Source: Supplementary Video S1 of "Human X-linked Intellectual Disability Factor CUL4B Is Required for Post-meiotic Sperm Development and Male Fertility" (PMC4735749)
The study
The authors use mice in which Cul4b, which encodes a scaffold protein of an E3 ubiquitin ligase, is deleted in embryonic tissues with Sox2-Cre, and examine the testes, germ cells and sperm of the males alongside controls.

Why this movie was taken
It is part of the basic description of sperm from these males. Sperm were released from the minced cauda epididymis into M16 medium and observed with a light microscope; the methods give adult males (P80), medium with 1% BSA at 37 °C, and about 30 min for dispersal. No fluorescent marker is used. Three panels are shown side by side under a printed title, 'Sperm motility': left, +/Y (wild type); middle, lox/Y (floxed Cul4b allele without Cre, a control); right, Δ/Y (Cul4b deleted). Each panel has a small scale bar at lower right, whose value is hard to read. No clock is printed, and the frame interval and playback speed are not stated.

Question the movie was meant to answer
How do the number of sperm in the field and their movement compare among the three genotypes?

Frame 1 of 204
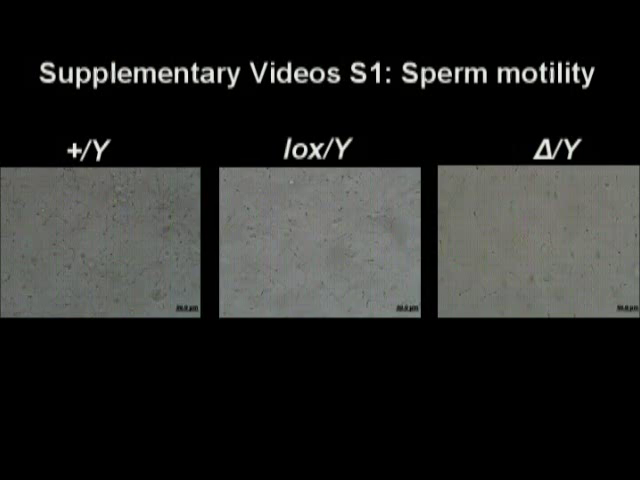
Each sperm cell here carries a condensed haploid nucleus in its head and a flagellum behind it, in which dynein motors slide the axoneme's microtubules to make the bending wave. Mitochondria in the midpiece and glycolysis along the principal piece supply the ATP. From other work, mouse sperm leave the testis unable to swim, mature in the epididymis and are stored nearly quiescent in the cauda; release into a medium like M16 lets bicarbonate and calcium raise cAMP and PKA activity, which starts vigorous beating. CUL4B holds together a ubiquitin ligase that marks proteins for destruction or regulation. Because Sox2-Cre deletes it throughout the embryo proper, a sperm defect could begin in germ cells, Sertoli cells or the epididymis, and this assay cannot separate them.

The sperm have already had time to disperse, and they lie scattered singly, visible unstained as small dark heads with some short stretches of tail. Wild-type and lox/Y sperm populate their fields fairly densely, whereas Δ/Y sperm look sparser, which would fit lower production or survival but could also reflect dilution or choice of field. A still frame cannot tell swimming cells from immotile ones, so motility remains open in all three genotypes.

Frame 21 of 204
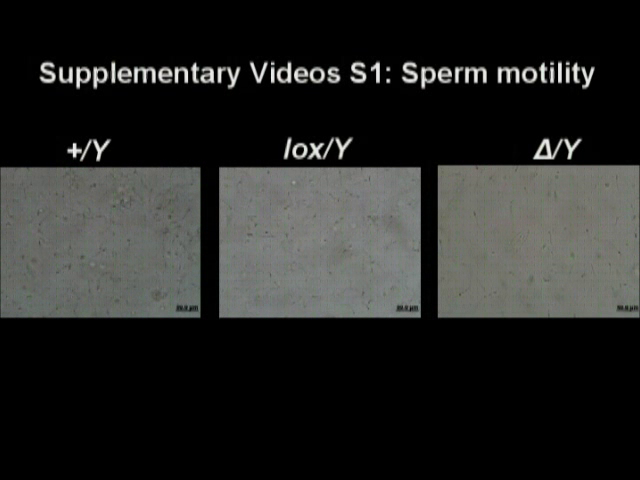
Control sperm are swimming: their flagella are turning ATP-driven dynein sliding into net propulsion. In the lox/Y field, the pattern of heads and tails is redrawn within a few frames, while a small round body and the blurred patches stay put, so bulk flow of the medium cannot explain the reshuffling. Wild-type sperm also change places among stationary round bodies, though some heads stay where they were. The floxed allele by itself therefore does not abolish swimming.

Many Δ/Y sperm keep their positions through this interval, and fewer appear to relocate, so their flagella seem to produce less forward thrust. They could still be twitching in place, which this resolution would hide. Poor axoneme assembly, low ATP supply or weak cAMP–PKA activation could each cause this, as could death or sticking to the glass; the movie does not discriminate. Their field also remains sparser, so the low count is not a single-frame accident.

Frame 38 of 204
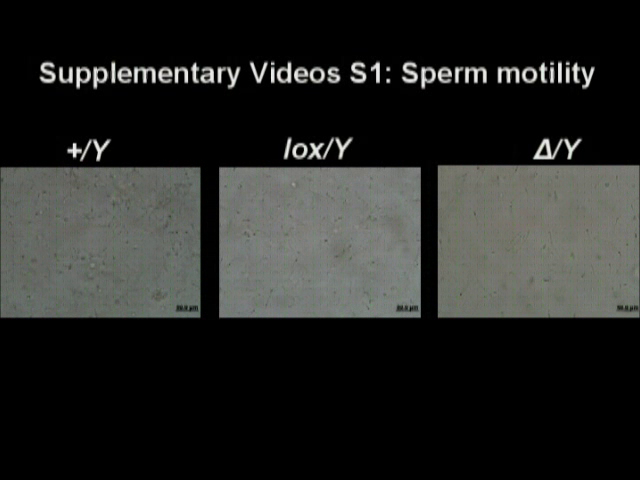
Control sperm keep swimming independently, with no sign of slowing over this short interval. In the lox/Y field most heads are in new places every few frames and show no common drift, while the overall density stays similar. Cells leaving the field or the focal plane are therefore probably balanced by others arriving, as expected if ATP supply keeps the dynein motors working. The population is mixed, though: one lox/Y head near the central blurred patch holds its place, perhaps stuck to the glass or spent. Wild-type sperm also mix movers with stationary heads.

Many Δ/Y sperm remain in the same places and at the same angles as before, but not all of these are inactive. One low in the field keeps its head fixed while its visible tail swings from a curved to a steeper pose around frame 34 and starts back, so at least this flagellum probably still bends under dynein power while its head is held. Two heads near the upper edge shift by a head length or two. Weak or blocked propulsion, rather than complete loss of beating, is therefore possible for some cells. Immotile sperm tend to settle, so their sparse field is hard to blame on cells swimming out of view, but unequal dilution remains possible.

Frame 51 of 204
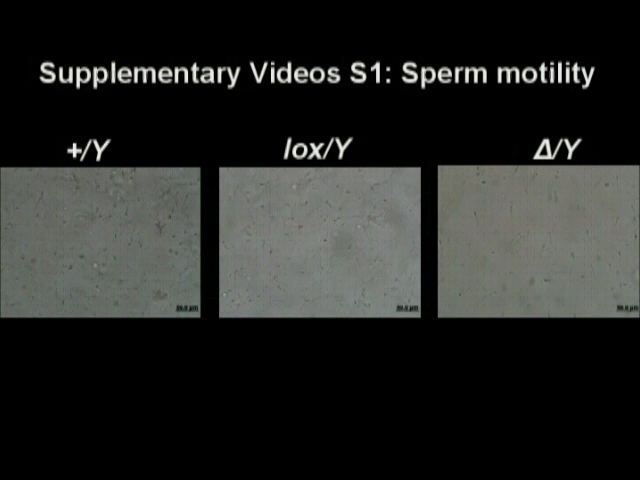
Sperm from both control genotypes are still propelling themselves, so their axonemes evidently remain powered. Most lox/Y heads again change places without a shared drift, around a round body that barely moves. The head beside the central blurred patch stays put throughout, so it is more likely anchored or immotile than briefly paused; an anchored cell could still be beating its tail. Streaks over that patch vanish by the end, but compression may leave ghosts of earlier positions, so I would not read this as a group of sperm swimming off.

Wild-type sperm also keep reshuffling, and a few gather into a changing cluster near the side of their field, perhaps held to one another or to debris.

Most Δ/Y sperm hold position and orientation, and their field stays sparse. Their poor displacement thus outlasts the brief pauses a swimmer might make. It is not universal: the sperm low in the field brings its tail back to the curved pose around its fixed head, and two heads near the upper edge shift by several head lengths while their neighbours do not move. A few Δ/Y flagella therefore seem to generate force and some slow progress.

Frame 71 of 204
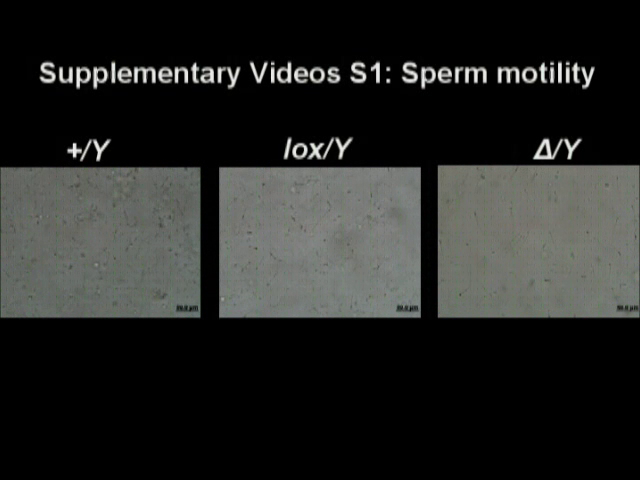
Lox/Y sperm now show that staying in place and being inactive are different states. One cell above the central blurred patch remains in nearly the same spot, yet its outline changes between bent and gently curved, probably because its head is held while its flagellum still beats. A loose group nearby also persists while its shape keeps changing, as tangled or tethered beating sperm would. Away from these, most lox/Y heads still redistribute without common drift, so net swimming continues. The head beside the patch remains fixed, with no resolvable sign of beating.

Wild-type sperm likewise keep relocating among persistent round bodies.

Many Δ/Y sperm, including several near the edges of their field, again hold position and angle. One in the middle of the field, however, folds from a straight rod into a hook around frame 62 and straightens again without leaving its site, much like the held lox/Y cell, so a second Δ/Y sperm probably still bends while tethered. Most of its stationary neighbours show no such change, which favours little or no beating in them, though small twitches would be lost at this resolution. Their field remains sparse.

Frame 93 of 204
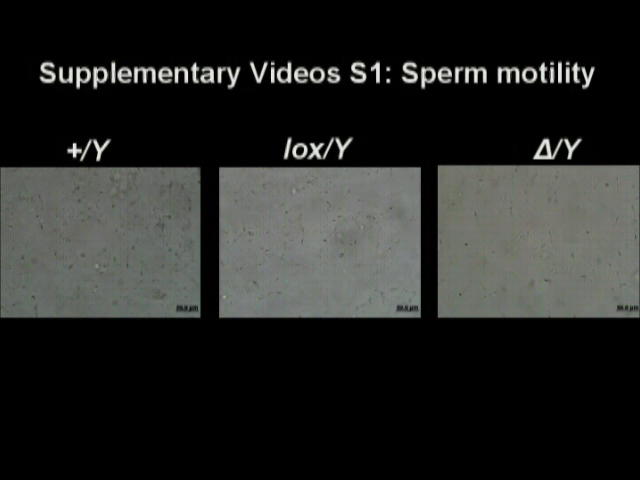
The lox/Y population continues to combine free swimmers with a few held cells. Heads away from the anchored ones occupy new sites every few frames, and heads come and go over the central blurred patch, with several there by the end. The bent cell above the patch still changes its curvature without leaving, which supports a beating flagellum on a tethered cell, and the single head beside the patch remains fixed. Free heads move too far between views to be matched one to one, so the movie shows that they displace but gives no swimming speed. Wild-type sperm likewise exchange places around nearly stationary round bodies.

Most recognisable Δ/Y sperm keep the same positions and angles throughout. The sperm low in their field is an instructive exception: its head stays put while its tail swings from curved to steep and back again, repeating a movement it has made before, as a tethered but powered flagellum would. The contrast with controls therefore lies mainly in how many cells make progress, and part of the shortfall is held cells rather than dead ones. Whether the motionless majority are dead, or alive with an axoneme or energy defect, would need a viability stain or electron microscopy.

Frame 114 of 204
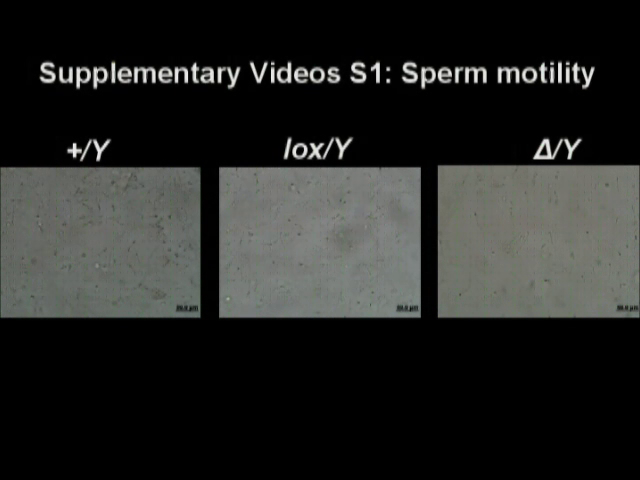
The Δ/Y population has incomplete rather than absolute loss of motility. Most of its recognisable sperm, including one near the upper edge, hold their places, but the low tethered sperm again swings its tail from steep to curved, and the hooked one in mid-field straightens at its site. Heads near the upper edge also shift against unmoved neighbours. One mid-field head fades where it stands, so some cells that seem to arrive or leave may only be changing focus. A flagellum can thus be built and powered without CUL4B, only less reliably. In other work CUL4A is needed in male meiosis and the two cullins often compensate for each other (PMC8535100), so partial compensation is a possible, untested explanation.

Both controls keep redistributing without any visible slowing. The bent lox/Y cell above the blurred patch again changes shape in place, as expected of a tethered, beating sperm. The head beside that patch shifts by about one head length and then returns to its site, so it is probably held on a loose attachment and need not be inert.

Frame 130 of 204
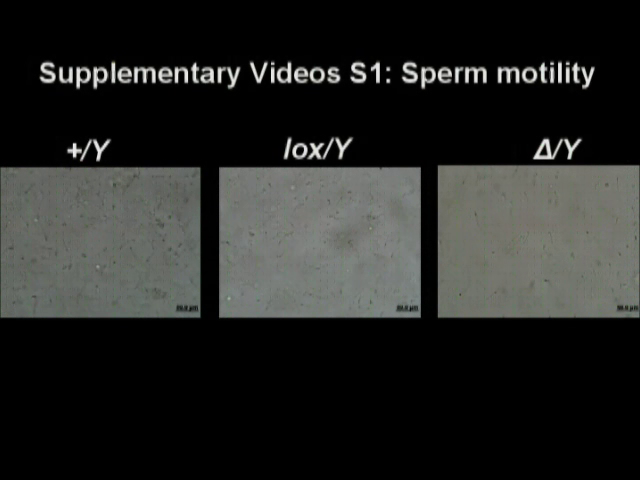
Control sperm remain motile, and some now look held to one another or to the glass without having stopped. In the wild-type field, the cluster near the side persists but keeps changing between a loose chain and a compact knot, which suggests flagella beating within a tangled group rather than a clump of dead cells. A small lox/Y group also keeps its site away from the blurred patch, and a short dark streak sits at the patch's lower edge by the end, while heads elsewhere come and go within a few frames as the round bodies barely drift. These held cells mean that counting only displaced heads would underestimate how many control sperm are active.

The same caution applies to Δ/Y. Most of its recognisable sperm, including the one near the upper edge and the low group, hold position and angle, and the low tethered sperm keeps its tail curved throughout, with no full swing. The mid-field sperm, though, folds into a hook and straightens again at its site, so intermittent bending continues there. One dark head near the upper edge also creeps a short way while its neighbours stay still, which fits weak propulsion.

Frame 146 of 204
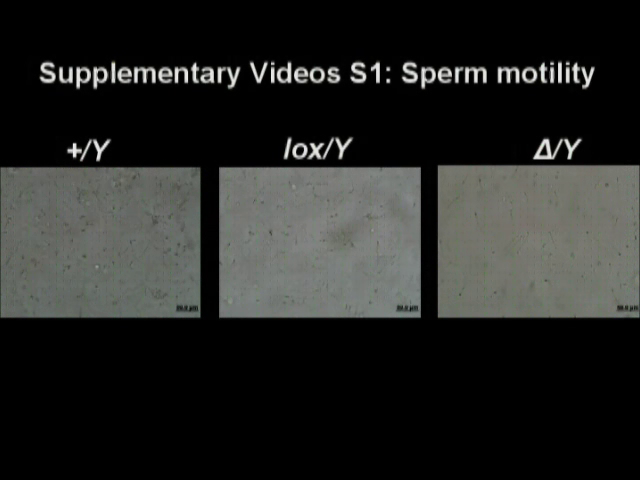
Some lox/Y sperm are apparently held where they meet other cells or material, while their neighbours swim on. The group beside the small round body keeps its site but goes from a compact knot to an open loop and then a flatter spread, as flagella still beating within a tangle would make it do. A dark, curved streak also stays at the edge of the central blurred patch for most of the interval, changing outline; the patch may be out-of-focus tissue that snags sperm. Free heads elsewhere still relocate, and the wild-type side cluster again changes shape without dispersing.

Most Δ/Y sperm still hold position and angle. The dark head low in their field does not move, but its tail swings from the curved pose to a steep one, so this cell is tethered and still bending rather than swimming off. A head near the upper edge darkens at one site and then stays there, as a weak swimmer that has settled or stuck might do, while another close by makes a small advance. Activity without CUL4B is therefore confined to a few cells, and attachment hides part of it.

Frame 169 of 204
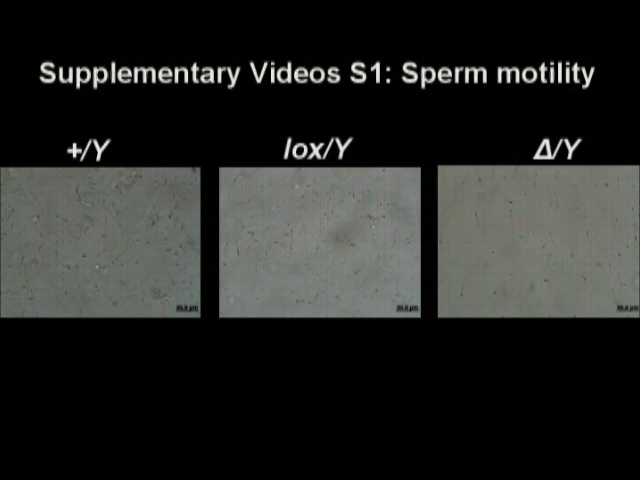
Some lox/Y sperm keep bending while held, so the loss of forward progress in these control cells is mechanical rather than a lack of power. A slender cell beside the blurred patch keeps its site through much of the interval, looking straight, then less distinct or bent, then straight again, as a tethered, beating flagellum would. At the lower edge of the patch, a dark streak also stays but turns from steep to nearly flat, probably pivoting about an attachment; this supports the idea that the patch snags sperm. Around them, free heads still relocate without common drift. Wild-type sperm also reshuffle among nearly fixed round bodies, so neither control is visibly tiring.

Most Δ/Y sperm retain their positions and angles, and their field stays sparse. The dark head low in the field keeps its site while its tail curves again and then returns to a steep pose, so its lack of progress is also at least partly mechanical. The mid-field sperm folds and straightens repeatedly as well. Near the upper edge one head creeps only a short distance over the whole interval, whereas control heads are redistributed within a few frames, so even the Δ/Y sperm that advance seem slow.

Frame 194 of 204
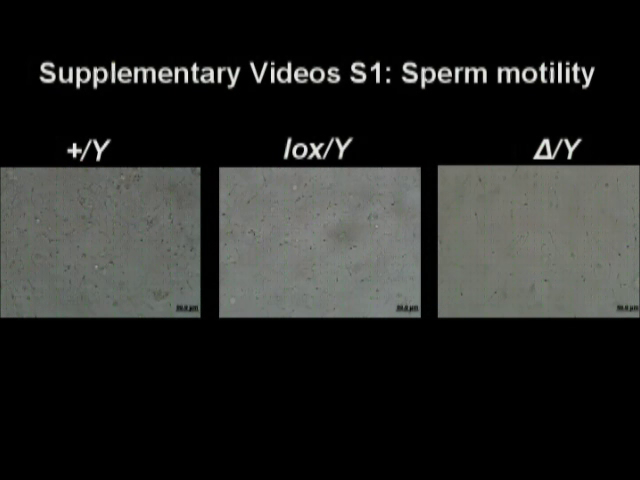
Both control populations are still actively propelling themselves near the end of the recording, and some of their sperm are still held at fixed points. In the lox/Y field, the dark streak at the lower edge of the blurred patch keeps its site, flattens, and then resolves into two neighbouring dark spots, so it may be two sperm caught together rather than one cell swinging. The head beside the patch becomes distinct again at its usual site, stuck or loosely held. The slender cell nearby keeps its place for most of the interval, straight at some moments and short or bent at others, before it is lost near the end, perhaps on release. Free lox/Y and wild-type heads keep relocating around slowly drifting round bodies.

Most recognisable Δ/Y sperm, including the upper one, still hold their places. Some fade by the end, which compression could explain, so I do not count that as departure. The low tethered sperm swings its tail from steep to curved and back, and one head below the upper edge advances by a few head lengths, so limited power persists in a few cells. Sparse numbers and poor progress therefore persist together without CUL4B, but whether they share a cause remains open.

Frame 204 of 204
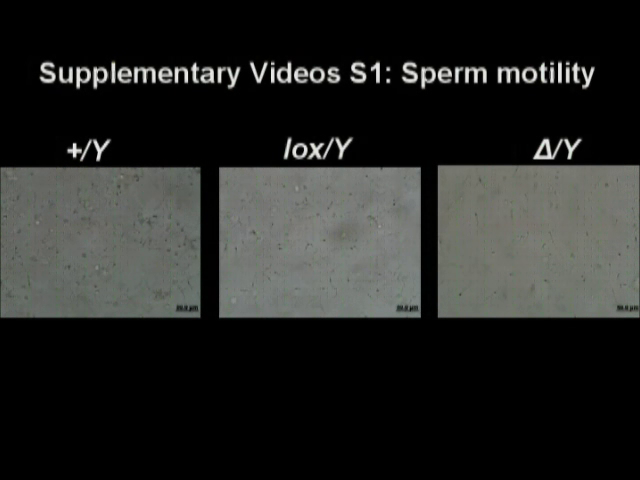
Control sperm are still swimming as the recording ends, with free lox/Y and wild-type heads changing places around round bodies that drift only slowly. The lox/Y knot away from the blurred patch keeps its site but opens and tightens again, as beating cells in a tangle would. The head beside the patch stays put throughout, which supports its being held there. The wild-type side cluster also persists.

Most recognisable Δ/Y sperm, including the upper cell and the dark low head, end where they were, although the tail of the low cell still changes its angle. Their field remains sparse, and some tails look clearer again, so the earlier fading was probably not departure.

Overall, the movie shows fewer Δ/Y sperm in view and a much smaller share making progress, with a few tethered cells still bending and a few creeping. Because lox/Y behaves like wild type, the floxed allele alone does not account for the difference, though no Cre-only control is shown. The low number suggests fewer sperm made or surviving, and the poor progress a flagellar, energy or activation defect; neither cause, nor the affected tissue, is resolved here.

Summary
Mouse sperm swim when dynein, fuelled by ATP, bends the flagellum. Release from the cauda, where they are stored dormant (PMC10335746), normally activates this beat through bicarbonate, calcium and cAMP–PKA (known from other work). Only frame numbers are available, so no rates per second can be given. At frame 1, wild-type and lox/Y sperm already fill their fields more densely than Δ/Y sperm. From about frame 21 to 204, most free control heads keep changing places without common drift among slowly drifting round bodies, so these cells propel themselves and do not visibly tire. Some control sperm are held in place. A bent lox/Y cell changes curvature on the spot (frames 56–114), and knots of cells open and tighten (about 130–204), probably because their flagella still beat. Most recognisable Δ/Y sperm keep position and angle throughout. A few do not: one low in the field swings its tail between curved and steep around a fixed head about six times (near frames 34, 78, 98, 142, 162 and 194), one in mid-field repeatedly folds into a hook and straightens, and a few heads near the upper edge creep slowly.

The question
The movie answers this in direction, with far stronger evidence for movement than for number. An automated count finds roughly 95 dark spots per frame in wild type, 70 in lox/Y and 45 in Δ/Y, though it includes debris and tail fragments. After 20 frames, about 80% of Δ/Y spots are still in place, against about a third in wild type and a fifth in lox/Y. Newly placed heads number around 20 per frame in each control and about one in Δ/Y. Lox/Y resembles wild type, so the floxed allele alone does not explain the difference; no Cre-only control is shown. There is one field per genotype, without a clock or resolvable beat frequency. Unequal dilution or choice of field could affect density, and the movie cannot separate death, sticking, or axonemal, energy or activation defects. In other work, removing Cul4b from germ cells alone gives poorly motile, misshapen sperm through impaired spermiogenesis, whereas removing it from Sertoli cells alone causes no spermatogenesis defect (PMC8535100), so a germ-cell origin is the likelier explanation for the poor movement.

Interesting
First, some held sperm keep bending in Δ/Y as well as in the controls, so displacement alone undercounts active cells in every genotype. I am fairly sure for the low Δ/Y sperm, whose tail is visible, and moderately sure for the others. High-speed imaging at higher magnification on non-stick chambers would test it.

Second, Δ/Y sperm are a mixed population: mostly motionless, with a few tethered beaters and a few slow creepers. This could mean that CUL4B makes flagellar assembly or activation reliable rather than possible, with CUL4A perhaps compensating in part. I am moderately sure of the mixture, and compensation is a guess. Single-cell tracking with a viability stain, electron microscopy of tails and rescue attempts with cAMP analogues or ATP in demembranated sperm would help.

Third, most other well-resolved Δ/Y heads show no tail movement above the background, which suggests little or no beating rather than strong beating against an anchor. I am moderately sure, but twitches would be hidden. High-speed flagellar imaging alongside ATP measurements would test it.

